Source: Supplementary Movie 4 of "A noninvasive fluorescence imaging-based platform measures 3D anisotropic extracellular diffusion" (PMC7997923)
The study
The authors built LiFT-FRAP, which bleaches a small 3D region of fluorescent dye with a laser, then images the surrounding volume rapidly by two-photon light sheet to measure how molecules diffuse along each direction in solutions, tissues and scaffolds.

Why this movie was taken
It is the example recording from native (untreated) cornea, measured in situ in a fresh, intact pig eyeball with the corneal epithelium removed. The tissue was stained with 20 kDa fluorescein-dextran (FD20). Green is the dye's fluorescence; each post-bleach image is divided by its pre-bleach image to even out the background, so darker means less fluorescence than before bleaching. No cells or fibres are labelled. A region of about 10 x 10 x 10 µm at the centre was bleached for 1 s before the movie starts. One 76 x 76 x 76 µm volume is shown as a cube with crossing planes; how the cube is oriented relative to the cornea is not stated. 40 volumes, 125 ms apart, 0 to 4875 ms. Scale bar 20 µm.

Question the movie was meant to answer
How does dye fluorescence in and around the bleached region change over time, and does it differ with direction?

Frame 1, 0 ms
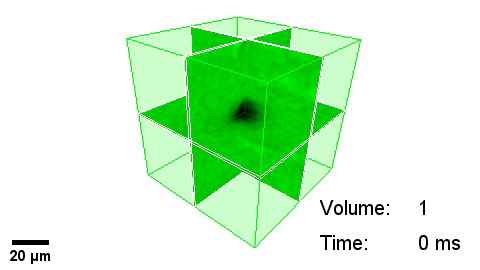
The tissue is probably corneal stroma, since the epithelium is gone, although the depth is not stated. Stroma is a hydrated stack of collagen lamellae, with thin fibrils spaced by proteoglycans and flat keratocytes lying between the layers. Because the cornea has no blood vessels, its cells depend on glucose, oxygen and larger solutes spreading through the water between the fibrils. FD20, a coiled sugar polymer a few nanometres in radius, stands in for a small protein making that journey. Collagen and proteoglycans should slow it, and because fibrils lie parallel to the corneal surface, they might slow it more across the layers than along them. The experiment tests this by destroying fluorescence locally and following how intact dextran replaces the bleached molecules.

At 0 ms the tissue holds a steep deficit of fluorescent dextran: the centre is nearly black, while dye farther out stays close to its pre-bleach level on all three planes. The deficit fades gradually outward rather than ending sharply, probably because dextran was already exchanging during the 1 s bleach, though the laser's own spread also softens the edge. It extends along all three planes, but perspective and a single time point cannot yet reveal a preferred direction.

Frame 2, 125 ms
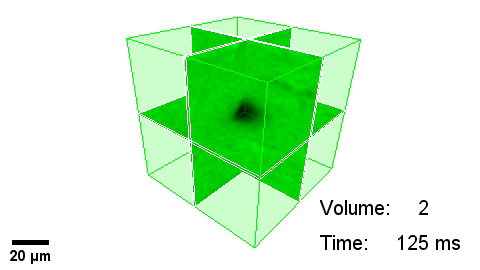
Intact dextran is already diffusing into the bleached stroma while bleached dextran moves out. In 125 ms the core deficit falls from about 85% to 77% of the surrounding fluorescence, well above the 1–2% flicker of the tissue around it, while the deficit keeps nearly the same extent on all three planes.

This is not a delayed start, even though a molecule diffusing at a few tens of µm²/s, a guess for a hydrated collagen matrix, would typically move only 2–3 µm along each axis in this time. A sharp-edged bleached block would change at its edge first and in its middle later. Here the middle changes most, as expected for a deficit that was rounded before imaging began, probably because dextran was already mixing during the 1 s bleach.

The deficit stays centred, so no bulk fluid flow or tissue drift is evident. A long dark streak appears in the tissue well away from the bleach; dextran could not empty such a band in one volume, so it is not transport. No direction of faster transport stands out yet.

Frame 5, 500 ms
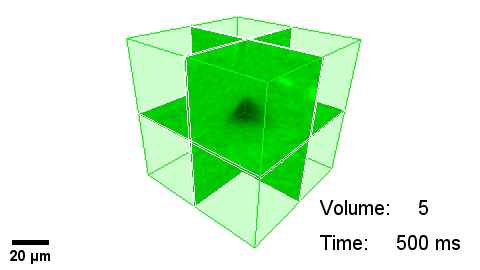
FD20 is exchanging between the bleached stroma and its surroundings. The core brightens steadily, its deficit falling from about 77% to 59% by 500 ms, while the zone of reduced fluorescence grows modestly wider, by roughly a tenth, and its edge softens.

Filling and spreading together point to diffusion: intact dextran moves inward through the water between fibrils, and bleached dextran moves out and dilutes its neighbourhood. Fluorescein recovering from a reversible dark state would brighten the core without widening the deficit, so it cannot explain the spreading, although it could add to the filling. The deficit already reached its half-depth about 9 µm from its centre horizontally at 0 ms. Starting from that breadth, diffusion at roughly 15 µm²/s, about 4 µm along each axis in 500 ms, would give a partial refilling close to what is seen.

The deficit remains centred. The widening is clearer vertically and along the horizontal axis that faint streaks in the tissue follow than along the other horizontal axis, but the difference is still small. Bright patches far from the bleach come and go between volumes, so they are probably not dextran transport.

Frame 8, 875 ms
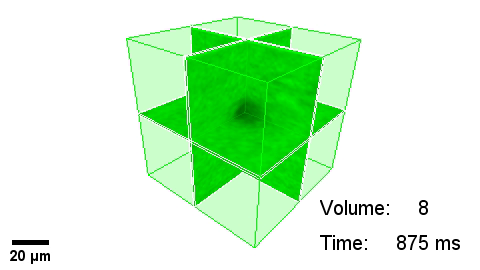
FD20 keeps refilling the bleached stroma: over these 375 ms the core deficit falls from about 59% to 43%, so half of the starting deficit at the centre has now gone. The rim grows more diffuse, but the visible extent of the deficit changes little. As bleached dextran dilutes into a much larger volume, the outer deficit probably becomes too shallow to stand out from the mottling.

At about 15 µm²/s, typical displacement along each axis is now about 5 µm, so intact molecules should be reaching the middle from every side. No sharp dark remnant keeps the original bleached outline, so nothing yet suggests a large bound fraction of dextran, although recovery is far from complete.

The deficit stays centred. It has lengthened a little along the axis of the tissue streaks and vertically, but not along the other horizontal axis; the difference is about a tenth and hard to judge by eye. The bright patches seen at 500 ms weaken at 625 ms and return more faintly in the same place at 750 ms. That is too fast for dextran to disperse and gather again, and random noise would not favour one place.

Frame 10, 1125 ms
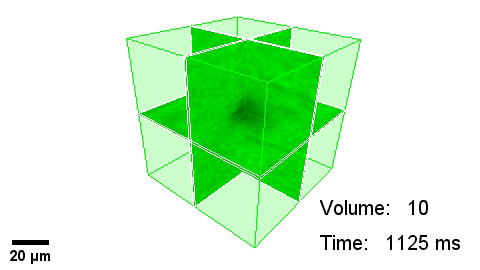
FD20 exchange continues, but more gently: over these 250 ms the core deficit falls only from about 43% to 40%, and its border blends further into the surrounding stroma. The dextran molecules themselves need not be moving any slower. Net flux follows the concentration difference, and earlier mixing has already flattened the steep gradient that drove the first refilling, so equally mobile molecules now produce less net change.

A bound or trapped fraction of bleached dextran could also slow recovery, but it should leave a dark remnant with the original bleached outline. The remaining deficit is instead smooth and still softening, which favours free diffusion, although only a later plateau could rule out a small immobile pool.

The deficit stays centred, so there is still no sign of bulk flow. It is now about a tenth longer along the axis of the tissue streaks than along the other horizontal axis, whereas at 0 ms it was slightly shorter. This hints at easier spread along that axis, but the difference is close to the mottling.

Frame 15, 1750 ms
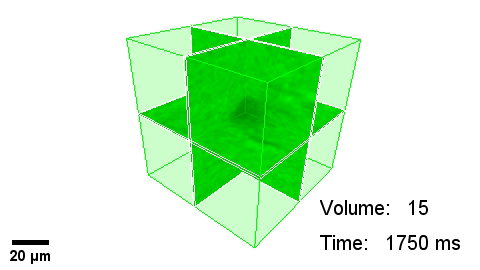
FD20 keeps mixing into the bleached stroma, and the core deficit lightens gradually from about 40% to 28% between 1125 and 1750 ms, leaving a shallow, blurred deficit that is still clearly darker than its surroundings. Without blood flow, and with no visible sign of fluid movement, thermal motion through the water between fibrils is enough to explain this exchange.

The persistence of the deficit tests the diffusion rate. At about 30 µm²/s in every direction, a sharply bounded 10 µm cube would by now keep only about 5% of its starting deficit at the centre, and the core keeps about a third. The deficit was already close to 20 µm across horizontally at 0 ms, however, and from that start an average rate near 15 µm²/s gives about the observed depth without any bound pool. A bound pool remains possible, but continued fading shows no plateau.

The deficit stays near the centre and is now about a fifth longer along the axis of the tissue streaks than along the other horizontal axis. A dark streak away from it, faint at 1000 and 1125 ms, reappears in the same place and sharply at 1750 ms, so it is more likely a fixed tissue feature imperfectly cancelled by pre-bleach division than dextran transport.

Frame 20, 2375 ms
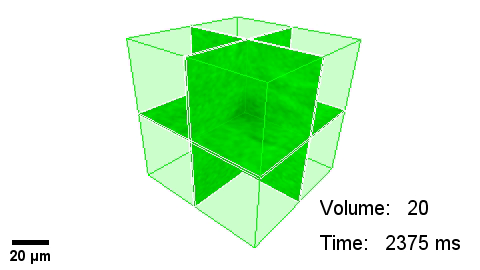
FD20 is still mixing into the bleached stroma, but the remaining change is small: from 1750 to 2375 ms the core deficit falls from about 28% to 22%, and its edge blends further into the surrounding tissue. Single steps barely exceed the flicker between volumes; only the whole interval shows the fading.

This slow tail is expected from free diffusion. Once bleached dextran has spread well beyond its starting region in three dimensions, the central deficit tends towards falling as time to the power −3/2. Here the broad starting deficit delays that limit, and diffusion near 15 µm²/s should remove only about a fifth of the depth over this interval, as seen. A shallow remnant therefore needs no bound pool, though a small one cannot be excluded.

The deficit stays near the centre and is now about a quarter longer along the axis of the tissue streaks than across it, because it keeps widening along that axis while its width across it has hardly changed. A bright patch at 2250 ms is gone 125 ms later, too fast for dextran to disperse. The dark streak seen at 1750 ms recurs faintly in place, again like a fixed tissue feature.

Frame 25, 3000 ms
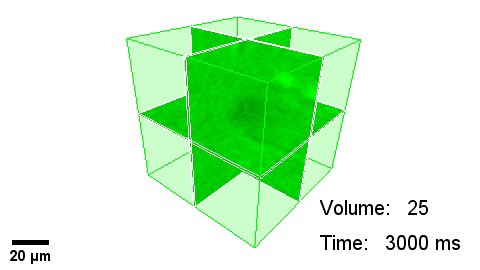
FD20 exchange is now close to the limit of what can be seen by eye. From 2375 to 3000 ms the bleached stroma stays slightly darker than its surroundings, and only averaging neighbouring volumes shows the core deficit falling from about 22% to 18%. Free diffusion from the broad starting deficit predicts a loss of about a fifth of its depth, so this near standstill does not show that dextran is trapped. A small bound pool would look similar here, and the planes alone cannot separate the two.

The remnant is smooth and still near the centre. Averaged over neighbouring volumes it is about 40% longer along the axis of the tissue streaks than across it, which fits easier movement along that axis, although the mottling makes the exact ratio uncertain.

Bright patches away from it are strong at 2500, 2750 and 3000 ms and weaken at 2625 and 2875 ms, always in much the same area, and the dark streak also recurs. Slight shifts of fixed tissue structure, perhaps lamellae or keratocytes, relative to the pre-bleach image are likely; dextran could not gather and disperse that quickly.

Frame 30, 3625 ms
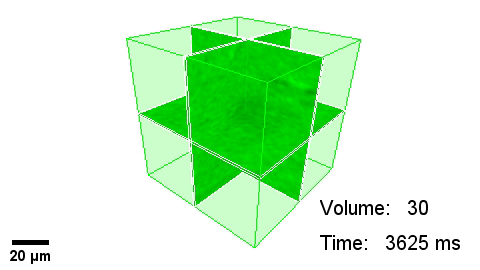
FD20 continues to mix in the stroma. The bleached centre is slightly lighter at 3625 ms than at 3000 ms and its border is harder to trace, but the change, from about 18% to 14% when neighbouring volumes are averaged, emerges only across the whole interval. Free diffusion predicts that the remaining deficit should lose a little under a fifth of its depth in this time, so the faint change fits. It leans against a large trapped pool, while a small one stays possible. The remnant is still near the centre and longer along the axis of the tissue streaks than across it.

The bright patches away from the centre are strong at 3000, 3250 and 3500 ms and weaken or vanish in the volumes between. The dark streak does not follow that rhythm: it is present from 3000 to 3500 ms, clearest at 3125 and 3375 ms, and fades by 3625 ms. The alternation of the patches supports fixed structure sampled at slightly shifted positions, perhaps by back-and-forth scanning or a small vibration. Dextran transport would not reverse every 125 ms.

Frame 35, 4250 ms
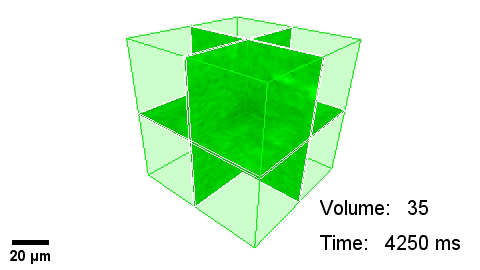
Free FD20 has probably kept mixing, but recovery across the bleached stroma can no longer be followed by eye. The centre is still slightly darker than its surroundings at 4250 ms, by about 15%, and any lightening since 3625 ms is within the flicker between volumes. Free diffusion predicts that the small remaining deficit should lose only about a sixth of its depth, so the apparent standstill neither shows nor excludes a small trapped pool. The remnant is smooth and near the centre, and still tends to be longer along the axis of the tissue streaks.

The bright patches away from the centre return at 3750, 4000 and 4250 ms, continuing the 250 ms rhythm. This favours alternating scan positions, although a vibration at a matching frequency could do the same. The dark streak, almost absent at 3625 ms, reappears in its earlier place at 3750 ms with a bright border and fades by 4250 ms without alternating. Such a pair would arise if a fixed structure, perhaps a lamella or keratocyte, shifted slightly from its pre-bleach position. Diffusion would not create a sharp deficit there.

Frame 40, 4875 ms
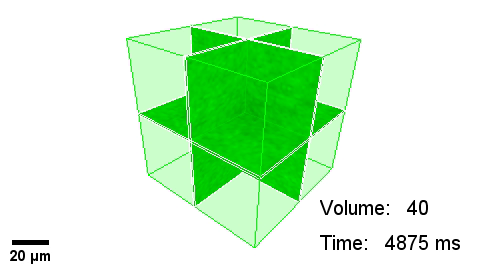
FD20 in the stroma is now nearly remixed. The bleached centre remains faintly darker than its surroundings at 4875 ms, by about 10%, slightly less than at 4250 ms. Free diffusion predicts a further loss of about a seventh of an already shallow deficit, so this is compatible with continued exchange.

Over the whole movie, the near-black core spread, softened and lost almost nine tenths of its starting depth in under 5 s, so most dextran must be mobile in the water between fibrils; a small trapped pool cannot be excluded. The deficit stayed near the centre, giving no clear sign of bulk flow. It did not spread evenly: its width along the axis of the tissue streaks grew from about 8 to 12–14 µm, while along the other horizontal axis it stayed near 9 µm. This suggests easier movement along one axis, perhaps with the local collagen, but only one corner of the volume is visible, and a slow shift of a few µm could mimic part of it.

The bright patches return at 4500 ms but only weakly at 4750 ms, when the dark streak away from the centre sharpens before fading by 4875 ms. The 250 ms rhythm is therefore not perfectly regular, though small shifts of fixed structure remain likely.

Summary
Corneal stroma has no blood vessels, so solutes reach its cells largely by diffusing through the water between collagen fibrils and proteoglycans. FD20 reports that movement for a molecule about the size of a small protein. At 0 ms, bleaching has left a nearly black, soft-edged core, already close to 20 µm across horizontally, in otherwise fluorescent tissue that is probably stroma. Intact dextran then enters as bleached dextran leaves, without delay. The core deficit falls from about 85% to 59% by 500 ms and 43% by 875 ms. Recovery slows after about 1 s, as expected when mixing flattens the gradient, even if the molecules remain equally mobile. The deficit is about 28% at 1750 ms, 14% at 3625 ms and 10% at 4875 ms. This central time course fits diffusion at an average of roughly 15 µm²/s with no trapped pool, although a small one remains possible. Spreading together with filling supports diffusion, but reversible dye recovery could contribute. The deficit stays near the centre, so no bulk flow is evident.

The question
The movie answers this in large part. Fluorescence in the bleached region rises fast during the first second (0, 500 and 875 ms), then slowly, and is within about 10% of its surroundings by 4875 ms. Around the region, the deficit widens modestly, but fluorescence outside it falls too little to follow with confidence. By eye no axis stands out, yet measured on the planes the spread is uneven. Along the horizontal axis that the tissue streaks follow, the width grows from about 8 to 12–14 µm; along the other it stays near 9 µm. The ratio goes from 0.9 to about 1.4, while in the study's isotropic glycerol recordings it falls slightly. Faster diffusion along that axis, perhaps two to four times, is likely but not settled: one corner of the volume is visible, fixed structure interferes, and the orientation to the lamellae is unknown.

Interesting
1. Bright patches and dark streaks away from the bleach reappear in the same places (for example, the streak at 375, 1750, 3125 and 4750 ms), the patches mostly every 250 ms. They may be lamellae or keratocytes shifted slightly from their pre-bleach positions, with alternating scan positions. I am moderately confident that they are fixed structure and unsure which. Unbleached recordings with second-harmonic imaging of collagen and a cell label would test this, and show whether the faster axis follows the fibrils.

2. The core fills faster than the deficit spreads: its estimated total falls by about half over the movie, whereas in the study's glycerol recordings it does not fall. Reversible dye recovery in the tissue, bleached dextran lost in a very shallow wide tail, or error from fixed structure could explain it. I am moderately sure of the mismatch but not of its cause. Shorter and weaker bleaches, several bleach sizes and whole-volume analysis would separate these.

3. The deficit fades smoothly, with no sharp internal boundary, so no barrier to dextran is apparent at this scale. The water spaces may be well connected, though pre-bleach division and blur could hide keratocytes; my confidence is low. Bleaching beside labelled keratocytes and using larger dextrans would test it.

